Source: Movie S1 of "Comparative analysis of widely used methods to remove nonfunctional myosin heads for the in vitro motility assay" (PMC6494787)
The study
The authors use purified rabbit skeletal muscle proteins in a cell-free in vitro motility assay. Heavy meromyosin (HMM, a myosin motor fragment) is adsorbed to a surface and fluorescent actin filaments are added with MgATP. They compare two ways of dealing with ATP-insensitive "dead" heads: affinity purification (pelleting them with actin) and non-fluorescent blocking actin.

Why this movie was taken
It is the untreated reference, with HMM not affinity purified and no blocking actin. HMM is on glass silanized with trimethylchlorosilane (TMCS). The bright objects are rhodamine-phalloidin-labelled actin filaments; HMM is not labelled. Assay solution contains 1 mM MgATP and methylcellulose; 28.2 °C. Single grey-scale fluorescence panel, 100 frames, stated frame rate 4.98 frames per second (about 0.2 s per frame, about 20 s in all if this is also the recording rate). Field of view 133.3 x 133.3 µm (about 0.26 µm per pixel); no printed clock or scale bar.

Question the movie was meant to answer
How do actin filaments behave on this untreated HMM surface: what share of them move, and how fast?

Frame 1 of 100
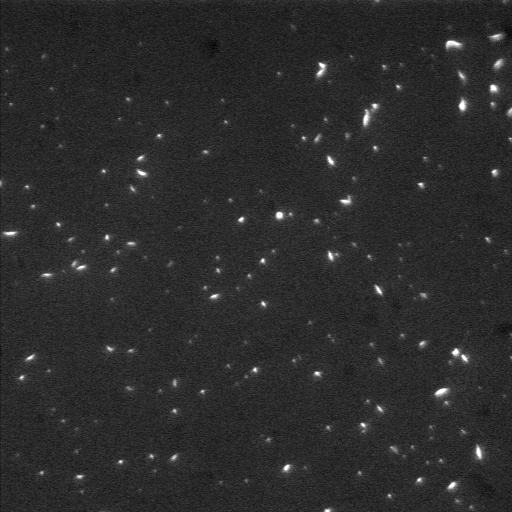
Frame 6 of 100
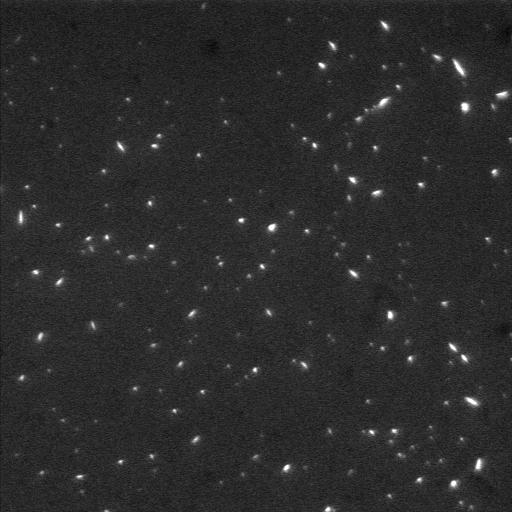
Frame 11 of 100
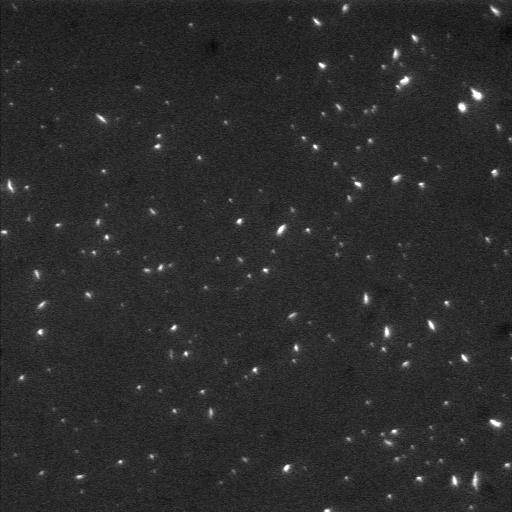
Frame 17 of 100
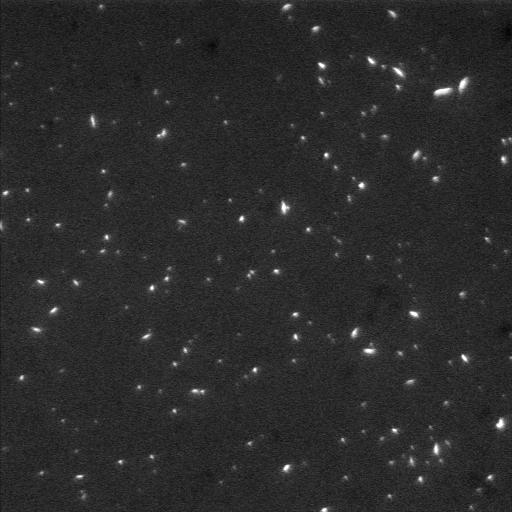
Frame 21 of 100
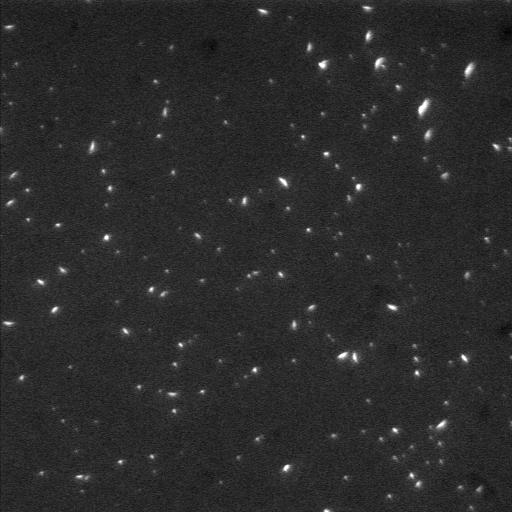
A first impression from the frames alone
Held bright filaments keep turning on the spot, so the hold stops translation but not the motors. Seen: several bright filaments stay in place for 1-5 s as round or slightly lobed spots whose orientation changes between frames, then re-extend and slide away. The notes measured about 105° per frame in the clearest case. Inference: at 4.98 frames per second that is about 1.5 turns per second. A filament circling at the free speed of about 8 µm/s at that rate would need a radius near 0.9 µm, roughly the size of the spots. The motors may therefore be running at nearly full speed around one pinned point or in a closed loop. Spiralling of pinned filaments is known in gliding assays. What is unusual here is how often it happens, how steady it is, and that it ends without visible damage to the filament. At this sampling, aliasing leaves both rate and sense uncertain.

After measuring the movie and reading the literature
Snagged actin filaments keep spinning in place
At 13 places in this movie a gliding actin filament that got caught on an untreated myosin surface did not stop but curled into a small spot and turned in one direction about once a second, and such spinning was nearly absent in three movies where non-working motors had been removed or blocked.

The cause could not be tested directly: no dead head is labelled, no titration exists, and there is one movie per condition. What follows is seen unless marked as inference.

On a surface where some myosin heads are dead, a caught actin filament might be expected to stop. In this movie, at 13 filtered sites, it does not. Bright filaments draw up into a compact spot, turn, and often slide off.

The turning is steady. The clearest spot circles a point at 0.38 µm, advancing 88 to 126° in each of ten steps; a second turns the other way at 118° per frame. Shuffling frame order leaves no detection in this movie. That is about 1 to 1.6 turns/s. Faster aliased rates would need a smaller orbit than seen, if filaments cannot exceed gliding speed. A second check, comparing spin sense with entry and exit, agreed in only 28 of 44 comparisons, so aliasing is unlikely but not closed.

The first reader's account narrows in three ways. The lower-right episode is several holds. 'Nearly full speed' is unproven: a ring moving at 8 µm/s roughly fits two spots and overpredicts the other two. Brightness is unchanged after 19 of 23 holds, but three lost about a fifth or more, so breakage is not excluded.

The other movies give the best evidence on cause. With common filters, the three movies without dead-head removal have 13, 10 and 14 spinning sites; the three with affinity purification, blocking actin or both have 0, 1 and 1. This supports dead heads as tethers, by inference. Against it, the filters were set after seeing raw counts, and the blocking-actin movie had 17 raw circling runs, mostly wide free turning or dim specks. Filament length, speed and adsorption also differ between conditions.

In S5 several spinners are resolved as curved arcs and one as an open ring. Both senses occur, 17 against 26. In S6 two spinners reverse at one site; whether that is re-anchoring is untested.

The source paper does not report rotation: its text, Fig. 2 (this experiment), Figs 3 and 5 and the supplement text give motile fraction and speed. The effect is known. The nearest paper opened, PMC12056559, says inactive motors pin filament ends and produce spiralling and beating; PMC9719553 says the same of microtubules and cites Bourdieu et al. 1995, not opened. What remains new is a count across six movies, so I score it low.

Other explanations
1. Random angular jitter of a stuck filament (<0.03): steps keep one sign for 10 to 49 frames; shuffled null 0 in the main movie, at most 1 elsewhere.
2. Aliasing, true rate about 250° or 470° per frame (about 0.07): at 8 µm/s those predict orbits of at most 0.11 µm (0.2 s exposure) or 0.28 µm (instantaneous exposure, 1 µm filament) against 0.36-0.53 observed. This assumes a filament cannot exceed free speed. The independent sense check was weak (28 of 44) and does not settle it.
3. Closed self-loop with no tether (about 0.08): resolved S5 cases are mostly open arcs and D begins with arrest, but single compact saturated spots cannot be told apart.
4. A tether other than a dead head, e.g. dust or surface defect (about 0.15): would not obviously fall with both treatments, but one movie per condition cannot exclude it.
5. Ordinary turning of free filaments: wide orbits in S3 (3-4 px, 6-9 µm/s); removed by the radius cut, which is a choice.
6. Drift, focus or playback artefact: neighbouring specks stay still while spots orbit; frame differences show no jump or repeat.

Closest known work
Nearest opened: PMC12056559, simulations of pinned filaments on motor beds. Same: it says inactive motors or defects pin one filament end and that spiralling, swirling and beating have been observed; it finds steady rotation and reversal for actin and myosin. Differs: simulated, permanent pin.
PMC9719553 (opened): microtubules on kinesin spiral when a pinned tip is free to rotate, attributed to defective motors or dust; 111 of 116 breaks occur while pinned. Differs: filament, motor, and outcome (breakage, not release).
Bourdieu et al. 1995, 'Spiral defects in motility assays': cited by PMC9719553, not opened, probably the prime precedent.
PMC5524339 (abstract only): intermittent sliding on HMM mixed with strongly binding non-motile myosin. PMC7948409 (abstract only): myosin force fragments actin.
Left as new: only the site count with and without dead-head removal in one movie set, and a possible reversal of sense.

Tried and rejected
Entry/exit rotation sign as an independent alias test: 28 of 44 agree (exit alone 14 of 20), too weak, and not supportive of a clean orbit.
Long-axis orientation: unreliable because spots are nearly round and saturated; centroid orbit used instead.
First detector script returned no output; rewritten.
Raw counts mix free turning, edge-cut and dim specks, including 17 in S3; filtered counts are used and were filtered after the fact. One kept S3 event (0.70 µm orbit) may be free turning.
Claim of nearly full motor speed: not kept, ring model fails for B and D.
Claim of no visible damage: narrowed to 19 of 23 with unchanged brightness; three fell to 0.73-0.82.

